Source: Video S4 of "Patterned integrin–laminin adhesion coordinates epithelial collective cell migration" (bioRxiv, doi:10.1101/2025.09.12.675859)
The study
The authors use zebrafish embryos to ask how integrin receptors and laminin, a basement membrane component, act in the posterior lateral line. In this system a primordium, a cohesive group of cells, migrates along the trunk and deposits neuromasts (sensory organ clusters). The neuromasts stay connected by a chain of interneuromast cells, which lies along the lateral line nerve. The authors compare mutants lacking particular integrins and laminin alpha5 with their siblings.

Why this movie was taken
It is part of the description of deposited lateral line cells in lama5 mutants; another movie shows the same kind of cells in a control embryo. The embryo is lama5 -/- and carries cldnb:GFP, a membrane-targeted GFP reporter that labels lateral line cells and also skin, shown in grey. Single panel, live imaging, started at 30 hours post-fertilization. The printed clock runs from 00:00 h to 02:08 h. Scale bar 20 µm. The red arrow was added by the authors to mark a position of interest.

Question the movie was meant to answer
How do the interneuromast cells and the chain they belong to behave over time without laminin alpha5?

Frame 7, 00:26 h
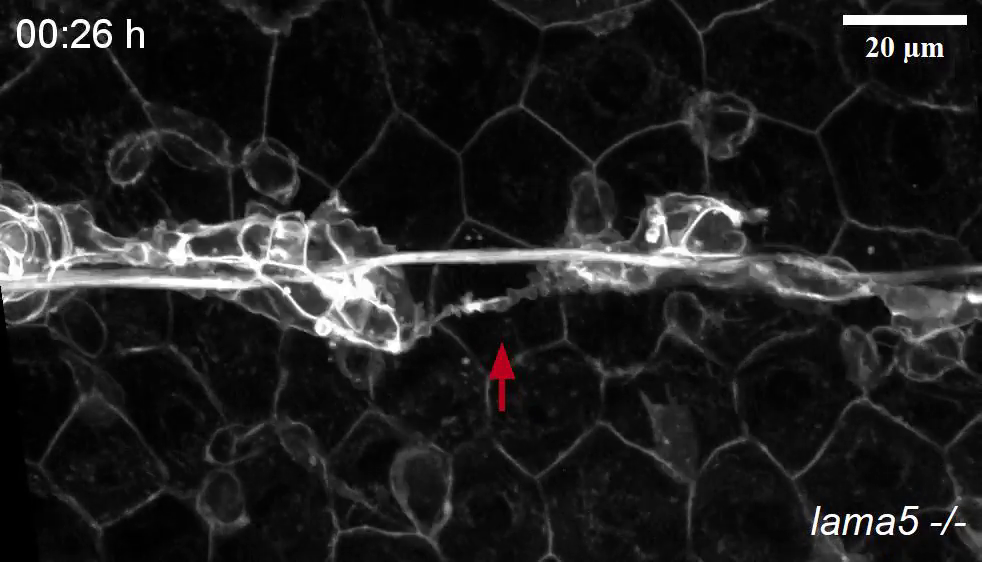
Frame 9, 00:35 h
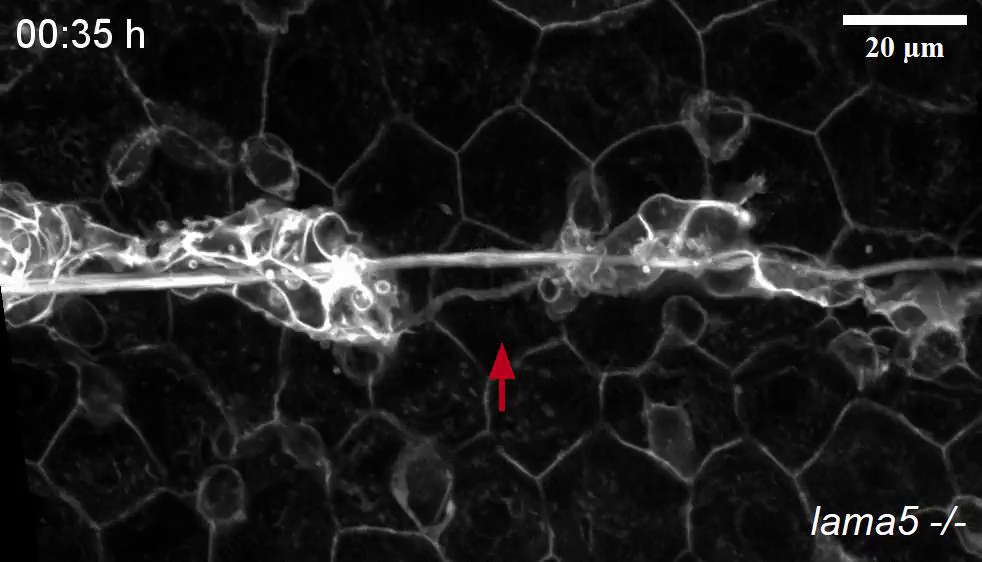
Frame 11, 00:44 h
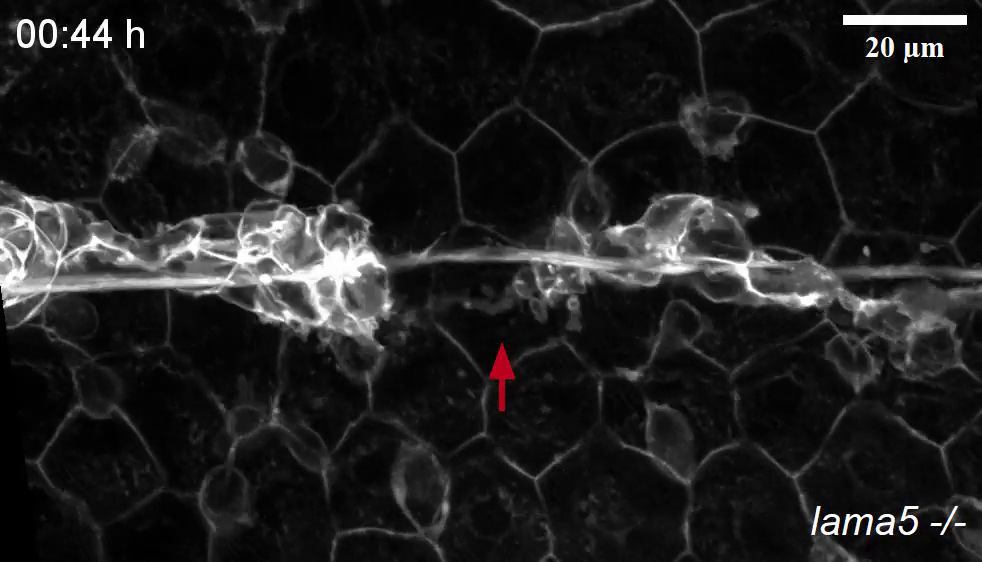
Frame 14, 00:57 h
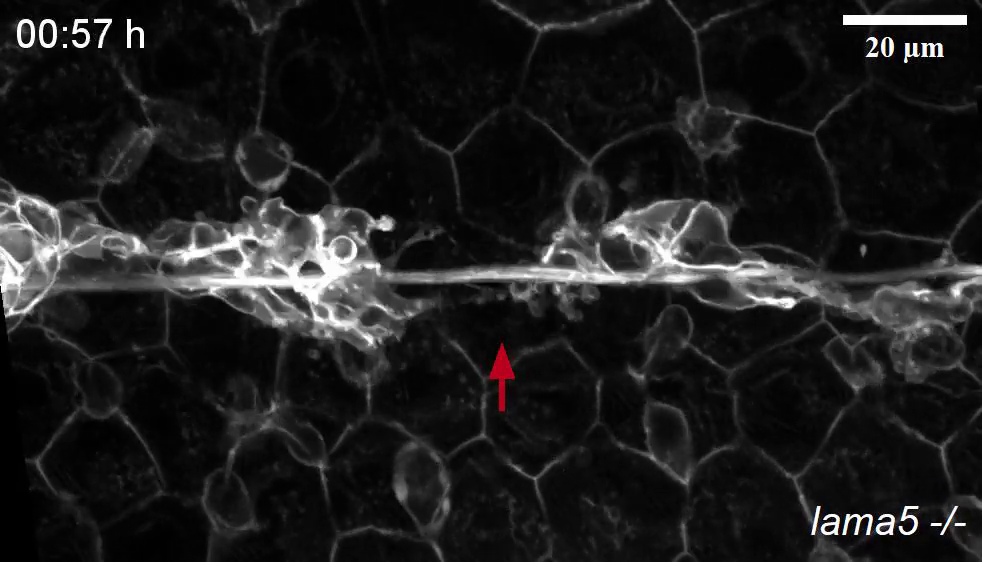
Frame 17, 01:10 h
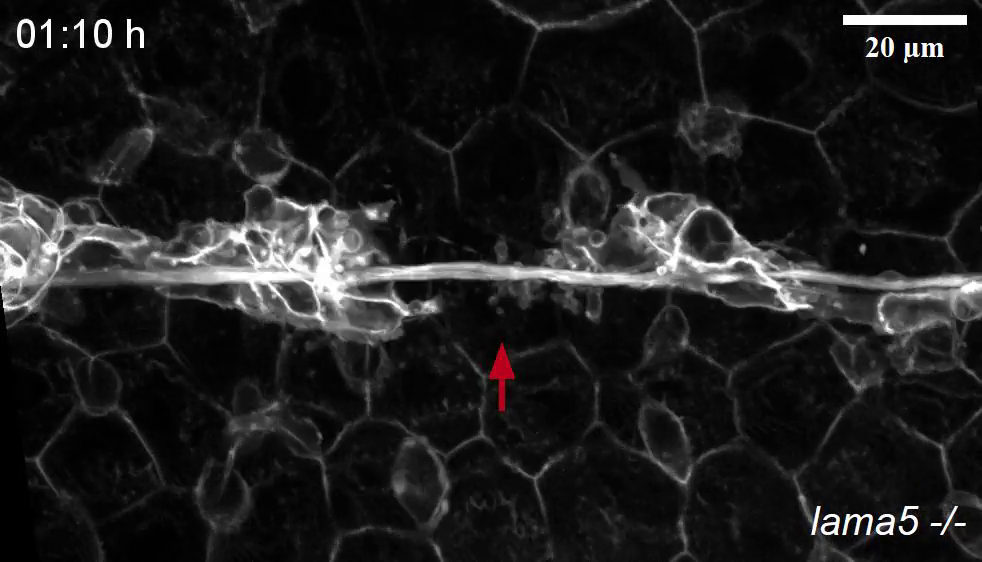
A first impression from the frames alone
The chain breaks where one bridging cell turns granular, blebs and fragments, with no recoil of the link. Frames: the smooth cell turns speckled at 00:22-00:26, blebs at 00:31-00:35, becomes stalked lobes and rings by 00:44 and scattered fragments on both sides of the nerve by 01:10. The strand is slack and dim as it fades, and the cluster ends move little while it fails. Knowledge: blebbing and fragmentation fit apoptosis, and loss of matrix contact can trigger anoikis. Inference: gaps in the lama5 mutant chain can arise by loss of a single, highly stretched cell, not only by cells pulling apart. The neighbours bleb reversibly at the same time, so the fate of this cell stands out. No death marker is present, and phototoxicity or damage could also be the cause.

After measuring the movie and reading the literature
A chain gap opens where a cell disintegrates
In one zebrafish embryo lacking laminin alpha5, one gap in the chain of cells along the lateral line nerve opened where a flat linking cell turned speckled, blebbed and shed pieces about half an hour before the connection was lost, so this gap looks like loss of a cell, although no test for cell death was made.

The tests that would settle this, a nuclear label and a caspase or annexin reporter, are absent, so death of the cell is inferred from shape. The count is one event: 1 of 1 gap formation, in 1 of 2 mutant movies.

At the start two lateral line clusters are joined by a thin strand drawn from a smooth, very flat cell that lies across the nerve at the edge of the right cluster. From 00:17 to 00:26 this cell becomes speckled and its strand beaded. Round blebs follow at 00:31-00:35, stalked lobes by 00:39-00:48, and from 00:53 separate rings and dots lie on both sides of the nerve; a few remain at 02:08.

The order matters most. Contrast at the weakest point of the strand is still 38-44 grey levels from 00:26 to 00:39, while the cell is already blebbing, then 21, 8 and zero at 00:53. Breakdown begins about half an hour before the connection is gone. Membrane signal in the cell's territory below the nerve peaks at 00:31 and falls about tenfold by the end. Drift, focus, repeats and saturation do not account for this.

Several measurements qualify the reading. Signal above the nerve rises as signal below falls, so some material may cross the nerve rather than vanish. The left cluster retracts by about 8 um over 50 minutes, though little while the link fails, and the strand had already thinned at 00:08 before recovering, so tension may contribute. Blob counts are no higher than in the other mutant movie. The nuclear shadow is lost during blebbing, and a flat cell again lies at the cluster edge at the end. It looks like a neighbour that spread in, but a cell that shed its periphery and survived is the main rival, at about 30%, against about 62% for an apoptosis-like death.

That laminin loss is the cause is untested. The second mutant movie shows no fragmenting cell, nor does the sibling, and light damage remains open. Neighbours bleb reversibly, as primordium cells do when the skin is removed (PMC7688310).

The preprint reports gap formation and attributes it to destabilised, over-active cells; Figure 6 shows fixed gaps and their lengths, not how one arises. The published version says the same, and exact searches for apoptosis and cell death found nothing. What is left as new is that this gap opened at a cell that was already breaking up. It is a lead: score many gaps at low light in mutants and siblings with nuclear and caspase reporters.

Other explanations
1. Retraction with shedding: the body survives, pulls into the right cluster and leaves torn protrusions (about 30%). For: a smooth flat cell again straddles the nerve at frames 26-30, spiky retracting edge at frame 10, the below-to-above shift of signal, very active neighbours. Against: the whole sheet, not only its edge, becomes speckled and lobed.
2. Light or mounting damage as the trigger (about 25%, overlaps with the main reading). For: starts within 20 min of imaging; left cluster blebs and forms vesicles reversibly. Against: no cell loss in the sibling and the other mutant over the same clock interval, one embryo each.
3. Tension tears a failing strand and the cell fragments as a result (about 15%, overlaps). For: strand very thin at 00:08, left edge retracts about 8 um. Against: the strand recovers to 41-44 while the cell is already blebbing, then fades without snap-back.
4. Focus, drift or display artefact (under 3%): excluded by a check.

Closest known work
Nearest: PMC13286361 (opened, keyword passages; Development 2026, the published version of this study). Same: gaps in lama5 mutants, and the gap movie. Differs: attributes them to destabilised, hypermotile cells and examines basement membrane discontinuity; exact searches for 'apoptosis', 'apoptotic' and 'cell death' returned no passage. PMC7688310 (opened, passages; eLife 2020): primordium cells bleb reversibly after the overlying skin is removed; similar blebbing on loss of a contact surface, but in the primordium, reversible, no gap. PMC13522565 (abstract only): zebrafish embryo epithelia engulf apoptotic targets. PMC4823859 and PMC9285731 (abstracts only): interneuromast cells in regeneration. What is left as new: the opening of one gap at a linking cell that fragments before disconnection. Eight literature searches found no such report; the index is incomplete.

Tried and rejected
Blob counting as a debris measure: dominated by skin puncta, and higher in S3 where no cell breaks up. Threshold cluster edges: unreliable where strand or nerve exceeds threshold, for example frame 17. Column-wise strand contrast: contaminated by the nerve edge, replaced by connectivity. Automatic scale-bar width failed; scale read from the printed bar. Nuclear-shadow tracking: lost in frames 6-9. Late ring as a proven engulfed corpse: rejected, similar rings elsewhere.

